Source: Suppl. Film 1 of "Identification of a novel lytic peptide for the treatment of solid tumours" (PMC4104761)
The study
The authors designed a cationic peptide of 27 D-amino acids, Cypep-1, and test how it affects cancer cell lines, normal human cells, artificial membranes and tumours in mice.

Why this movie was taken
To follow the kinetics of the peptide's action on living cells in culture. A monolayer of 4T1 mouse mammary carcinoma cells, seeded 24 h earlier in a 24-well dish, was given 20 µg/ml Cypep-1 and observed immediately on a Zeiss LSM510 Meta confocal microscope at 37°C and 5% CO2. There is one bright-field panel in greyscale, with no fluorescent marker visible. The paper gives 3 h of observation; the file has 65 frames, but the frame interval, the exact time covered and the scale are not stated, and no clock or scale bar is visible.

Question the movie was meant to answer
Does the appearance of 4T1 cells change during exposure to Cypep-1, and if so how, when and in which cells?

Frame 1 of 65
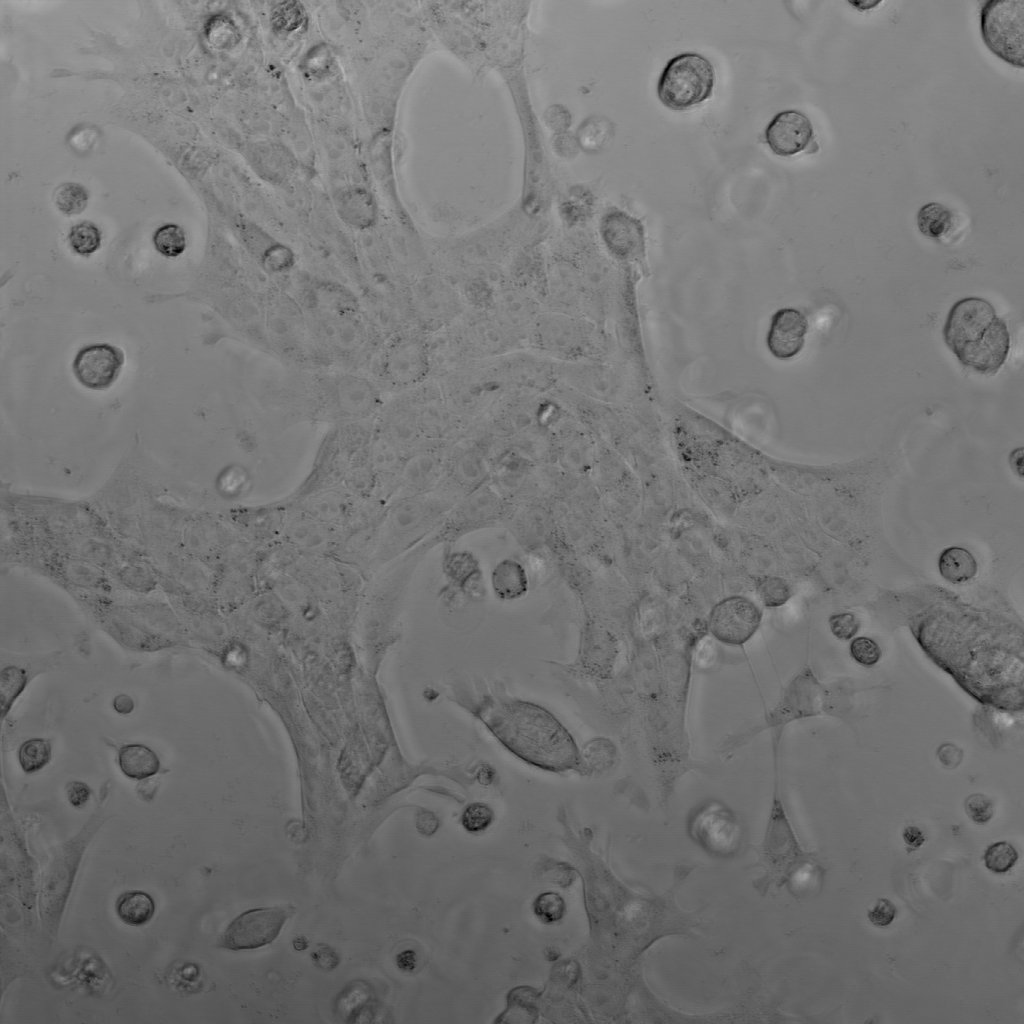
These 4T1 mammary carcinoma cells live as a connected epithelial sheet. Each cell is held flat by integrin adhesions to the plastic, by cadherin junctions to its neighbours and by actin tension, while its plasma membrane keeps ions and water in balance. Cypep-1 probably challenges that membrane first: cationic peptides are known from other work to bind anionic surfaces, which many cancer cells expose, and D-amino acids resist proteases. If it breaches the membrane, swelling, blebbing and sharper nuclei should come early; a signalling-driven death should be slower, with shrinkage.

At this first frame the sheet still looks intact. Its cells are so thin that they barely refract light, with faint nuclei and nucleoli, and dark granules, probably lipid droplets or lysosomes, cluster around some nuclei. Smooth concave margins span the cell-free gaps, suggesting that the sheet is under tension, and a few spindle-shaped cells extend long, thin processes. Many rounded cells already sit singly or in pairs in the gaps and on the sheet; they could be poorly attached, dividing or dying, and some small, dark, granular ones look dead. Because observation began immediately after dosing, these are best taken as the baseline, not as evidence of a peptide effect, though a very fast response cannot be excluded.

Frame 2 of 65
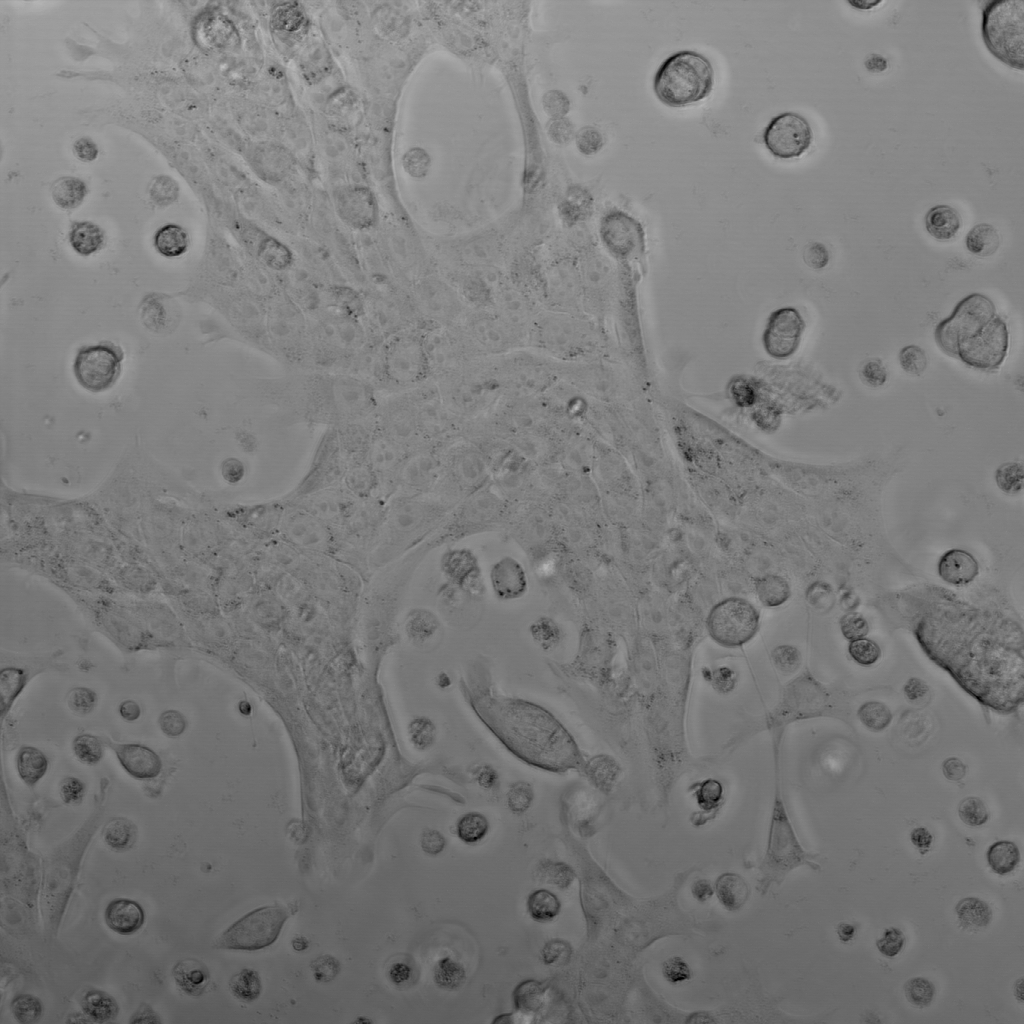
The loose cell population is probably settling out of the medium, while the attached 4T1 sheet holds. Many more small, rounded, granular cells now lie in the gaps, yet the sheet has lost no matching area. Several sit where blurred, bright cells floated above the focal plane in frame 1, so these have come down into focus rather than rounded up from the epithelium. Adding the peptide solution may have stirred them up. Some, such as the dark, ragged clump near the sheet's edge, look already dead, so the number of round cells is a poor measure of killing here.

The sheet's curved margins, faint nuclei and granule clusters persist, and the spindle cells keep their fine processes, so adhesion and actin tension evidently still hold. No widespread swelling or blebbing shows. One rounded pair has gained a third lobe, either a membrane bulge or a newly settled neighbour. Early peptide binding would be invisible in bright field.

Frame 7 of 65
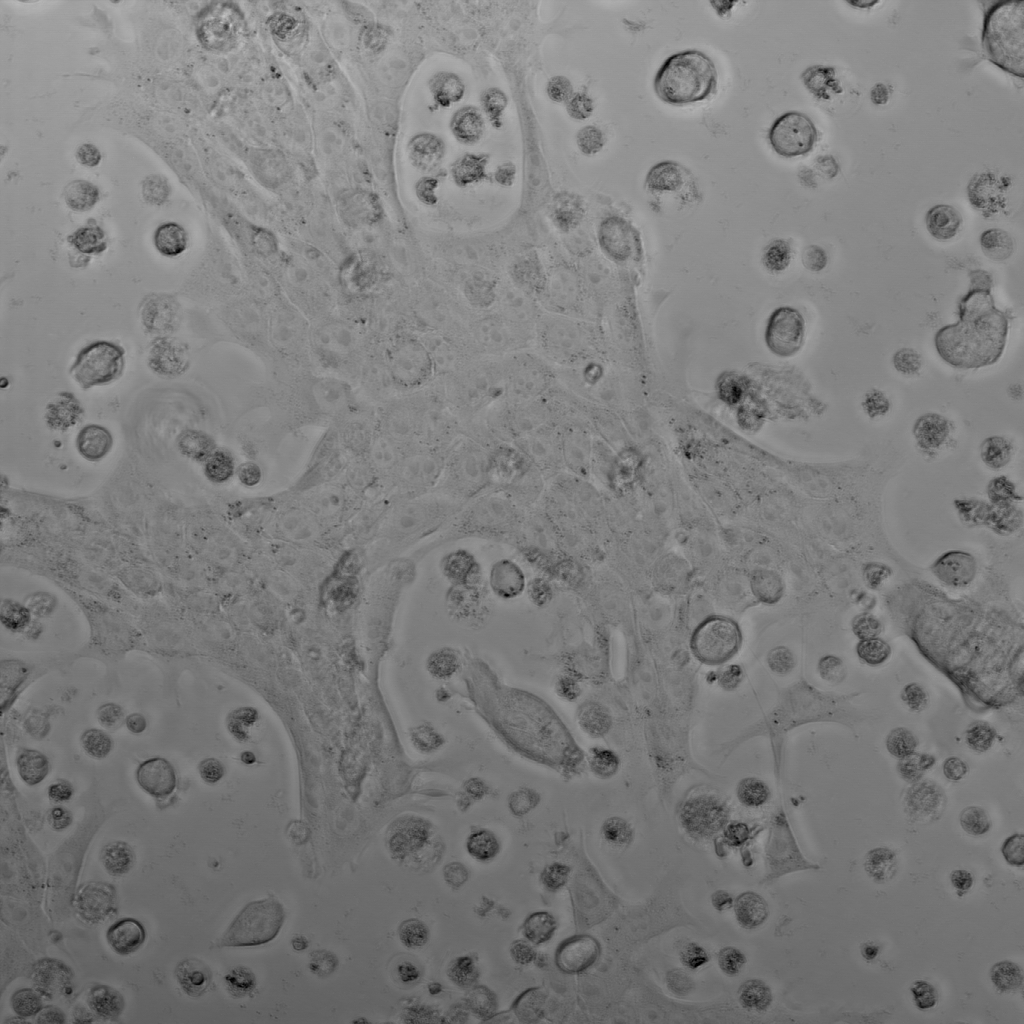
The 4T1 sheet still holds while the loose population keeps raining onto it. The oval gap enclosed by the sheet fills stepwise, from one granular cell to about eight, without its margin retreating, and a clump beside the sheet drifts from blurred into sharp focus. Arrival from above, not death in place, thus explains most of the new round cells; many are ragged, probably dead or dying, but where they were damaged is unknown.

A few less anchored cells do change. A teardrop-shaped cell pulls in its tail and rounds, probably because adhesion weakens while cortical actomyosin contracts, which can occur in mitosis, detachment or early injury. The lobed pair becomes a smoother body with an elongating protrusion, favouring a membrane bulge over a settled neighbour as its third lobe.

In the sheet, a narrow slit opens early but barely widens, suggesting local loss of contact under tension. General lysis is not evident; a peptide effect on individual cells remains possible.

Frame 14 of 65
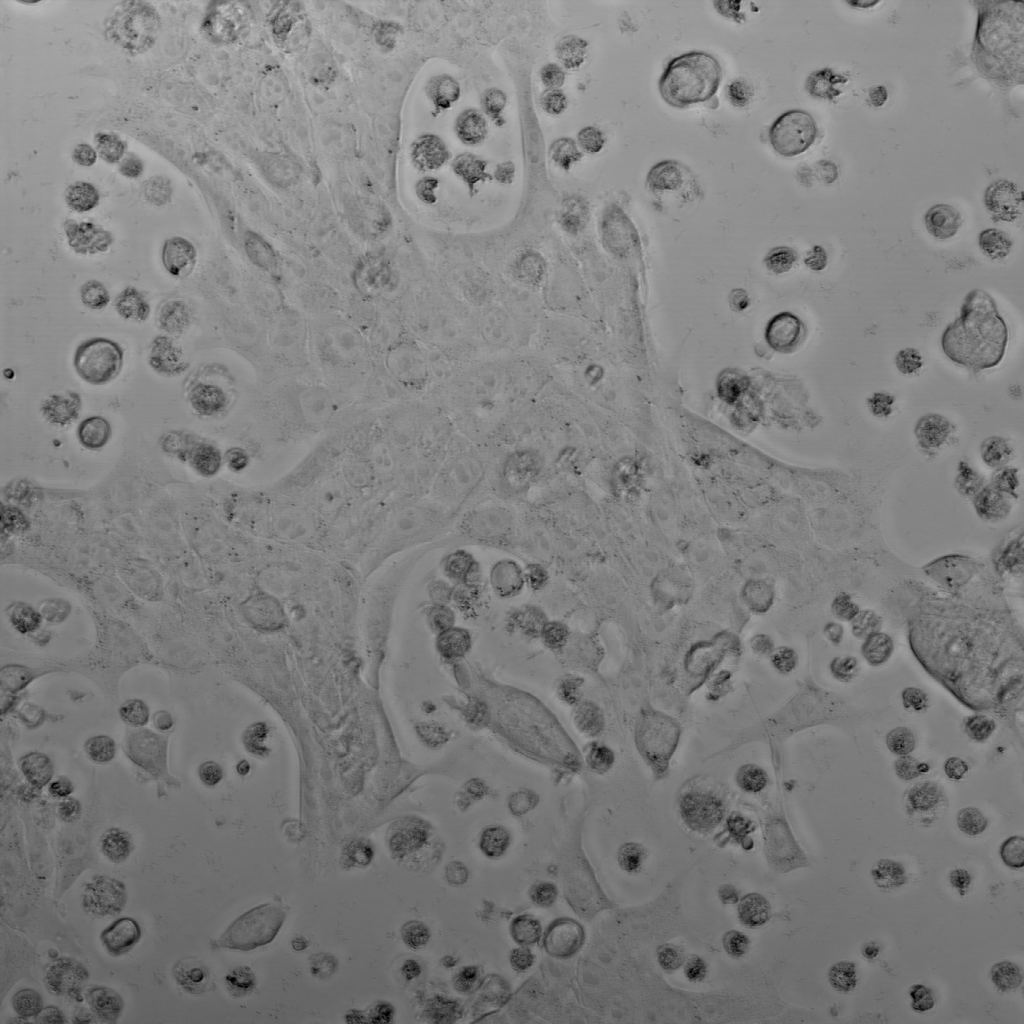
The attached 4T1 cells are still doing work that needs living cytoskeletons and intact membranes. Two round cells flatten into angular shapes and gain edge contacts, probably through new integrin adhesions. Rounding here is therefore reversible and no reliable sign of killing.

One large, smooth, round cell at the sheet's lower margin may be early damage instead. It already holds a granular clump against one side, then shrinks over a few frames and folds into two unequal, still joined lobes, one smooth-rimmed and one granular. The unequal contents and lost size argue against cytokinesis; extrusion of damaged cytoplasm, or separation of a granular body it had enclosed or touched, fits better.

A flat cell at the sheet's tip retracts into a spindle, then a compact teardrop, as if its adhesions yield to contraction. In the companion film of this same field the cell stays filled with dsRed, so its membrane still holds protein; mitotic rounding, migration or early injury remain possible.

Granular clumps slide off the sheet into the lower gap, confirming that loose cells redistribute. The sheet's main margins hold, with no general lysis.

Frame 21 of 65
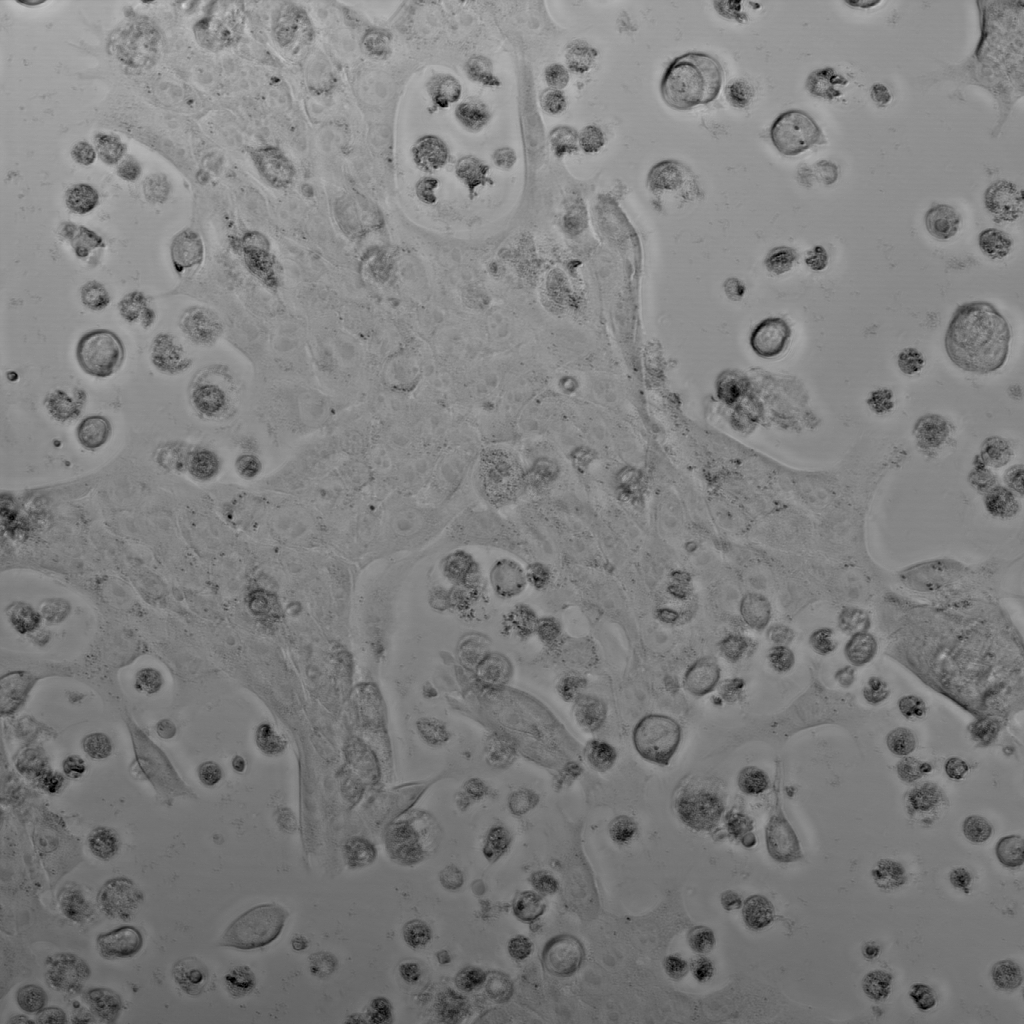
Membrane failure now reaches single cells within the 4T1 sheet, at different moments. In the companion dsRed film of this same field, a patch of flat, labelled sheet beneath a smooth oval cell loses over 80% of its signal between frames 16 and 17, just as the same place turns dark and granular, while the oval cell on top remains. A long, labelled cell bordering the lower enclosed gap then loses about 90% between frames 20 and 22 and becomes grainy. Protein that fills the cytoplasm leaves this fast most simply through a breached membrane. An unlabelled oval cell also turns granular, and a rounded one resolves into dark bodies inside a clear rim, probably condensed chromatin. Scattered timing argues against synchronous lysis. Cause stays open without an untreated culture.

Adhesion is also yielding. The teardrop cell at the lower margin becomes a smooth sphere but keeps its dsRed, so it has rounded without rupturing; a neighbouring flat cell contracts into a tailed drop, and cells along one strand thicken, probably as actomyosin tension outpulls integrin contacts. The large lobed cell reabsorbs its protrusion. The two-lobed cell at the margin separates from its granular lobe. Most of the sheet remains flat.

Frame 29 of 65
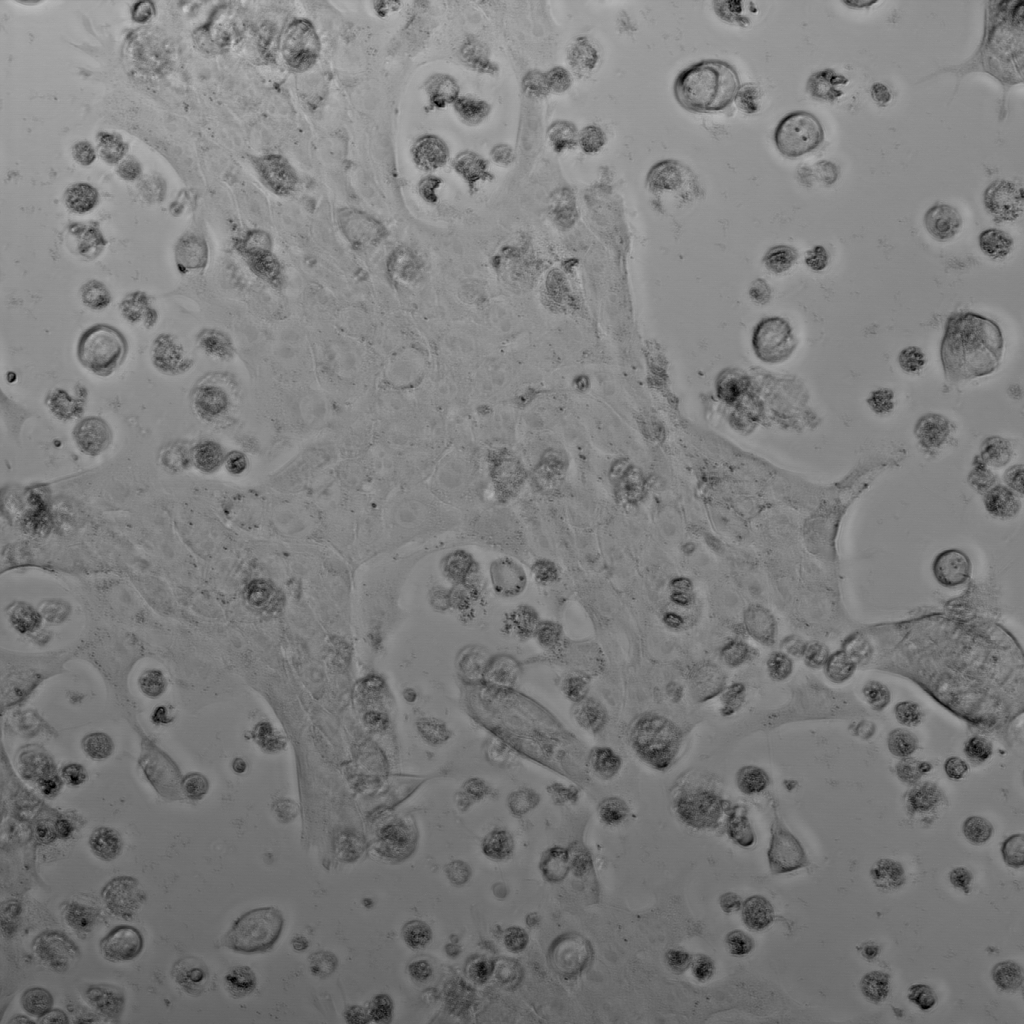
Injury and retraction now appear side by side with active reattachment, so the culture still is not failing as one unit. The teardrop-derived sphere at the sheet's lower margin abruptly loses its smooth rim and becomes granular with clear patches, which it keeps. Yet the companion dsRed film of this same field shows the cell still full of label throughout, so its plasma membrane has not ruptured; vacuolation or cytoplasmic reorganisation, perhaps sublethal injury, fits better. The large, once-lobed cell holds its round form, then darkens and turns angular, from shrinkage or renewed adhesion.

Beside the right-hand gap, a flat, lens-shaped cell disappears as a smooth sphere takes its place, with its weak dsRed still inside, most simply rapid rounding with an intact membrane. The sheet's nearby margin draws back into a deeper arc, leaving a thin process, probably because actomyosin tension overcomes weakening integrin contacts.

Yet an oval cell on the sheet gradually flattens, and the tailed drop broadens its base, probably through new adhesions. Most of the sheet holds; without a control, the peptide's share is unknown.

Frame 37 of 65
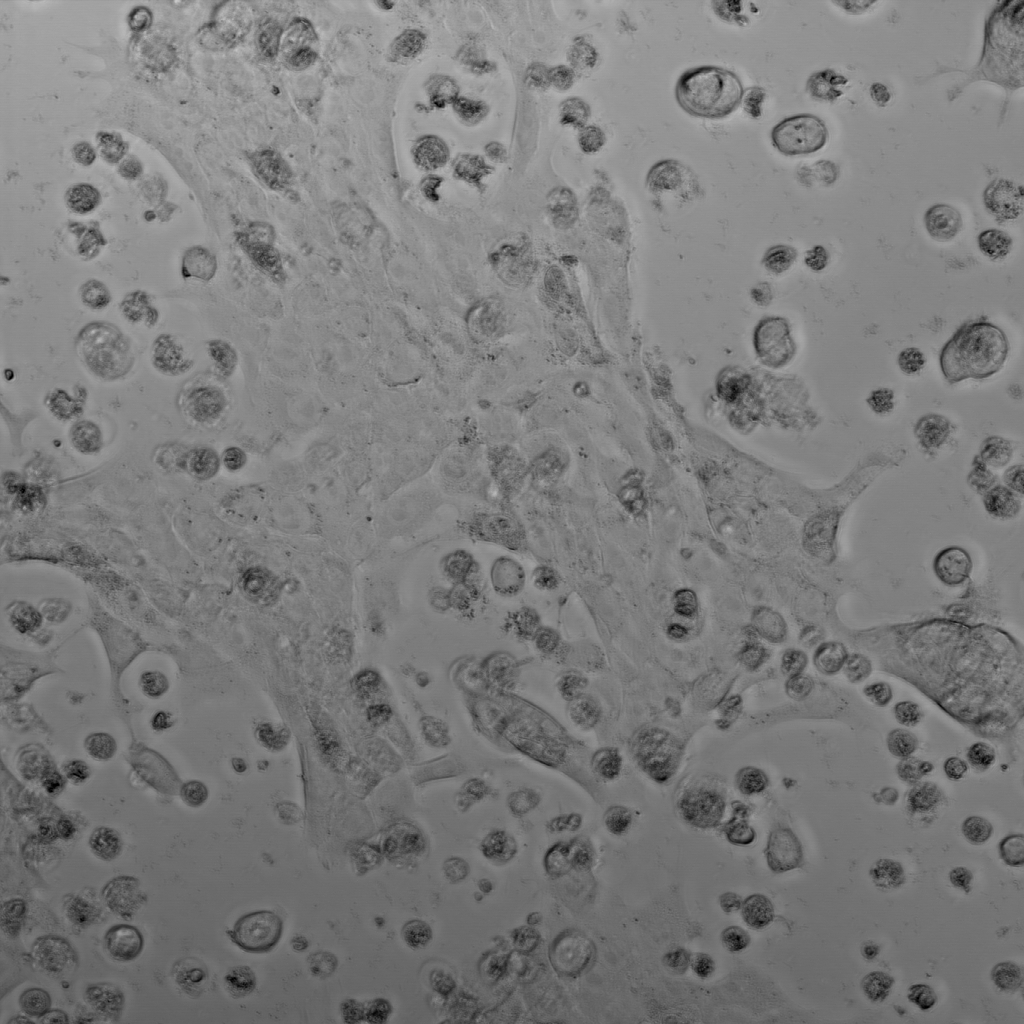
Injury this interval strikes one loose cell and one cell in the sheet, while other 4T1 cells still move and remodel. A large, smooth sphere in the left-hand gap bulges briefly at one side, loses its crisp rim within about two frames, swells slightly and stays pale and mottled. Lost refractility with swelling fits a leaking membrane, though this cell carries no dsRed to test it and secondary necrosis would look similar.

A labelled flat cell bordering the lower enclosed gap gives a firmer case. It darkens and grows granular over several frames, and in the companion dsRed film of the same field it then loses about two thirds of its signal between frames 34 and 35, leaving specks around the nucleus. Damage inside the cell thus seems to come before the membrane gives way.

The sheet is losing cohesion locally: a seam opens along its right-hand strand, and a tethered cell on the left rounds up, probably as contraction outpulls adhesions.

Yet one rounded cell travels steadily across the sheet for roughly two cell diameters while its neighbours stay put, favouring active crawling over drift. Two spheres in the right-hand gap turn oval or angular, perhaps respreading. Injury remains cell by cell.

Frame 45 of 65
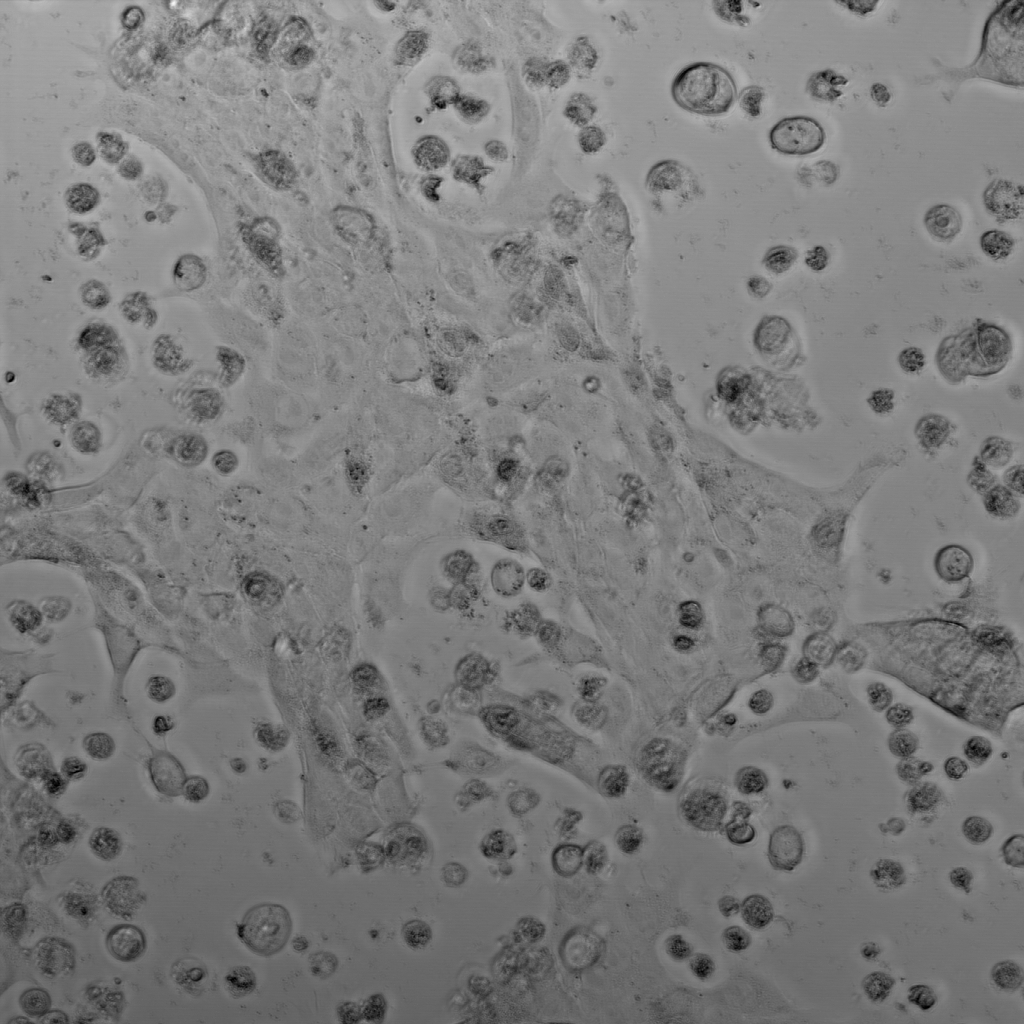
Rounding and injury are accumulating among the 4T1 cells, still asynchronously. In the lower left gap, a spindle cell that had been rounding becomes a pale sphere with its rim softening, while the companion dsRed film of this same field shows it still full of label; it is probably swelling with its membrane still closed. A second tethered cell on the left shortens from a spindle to an oval, the teardrop in the lower gap loses its tail, and the cell in the upper right corner withdraws one of its fine processes and shortens others, probably as actomyosin tension overcomes weakening adhesions. A pale crescent also opens around dark bodies in the lower right strand and persists, so local cohesion is yielding.

More compact, dark, granular bodies appear within the sheet, at least partly suggesting new cytoplasmic or nuclear condensation, although moving or settling cells could contribute. In the right-hand gap, one sphere gains a pale bulge while keeping its dsRed, which fits blebbing without rupture; the large cell that had begun to taper now has two lobes.

The pale, mottled sphere darkens, first at one pole and then more widely, most simply because its contents collapse after swelling. Much of the sheet remains flat, arguing against uniform rapid lysis.

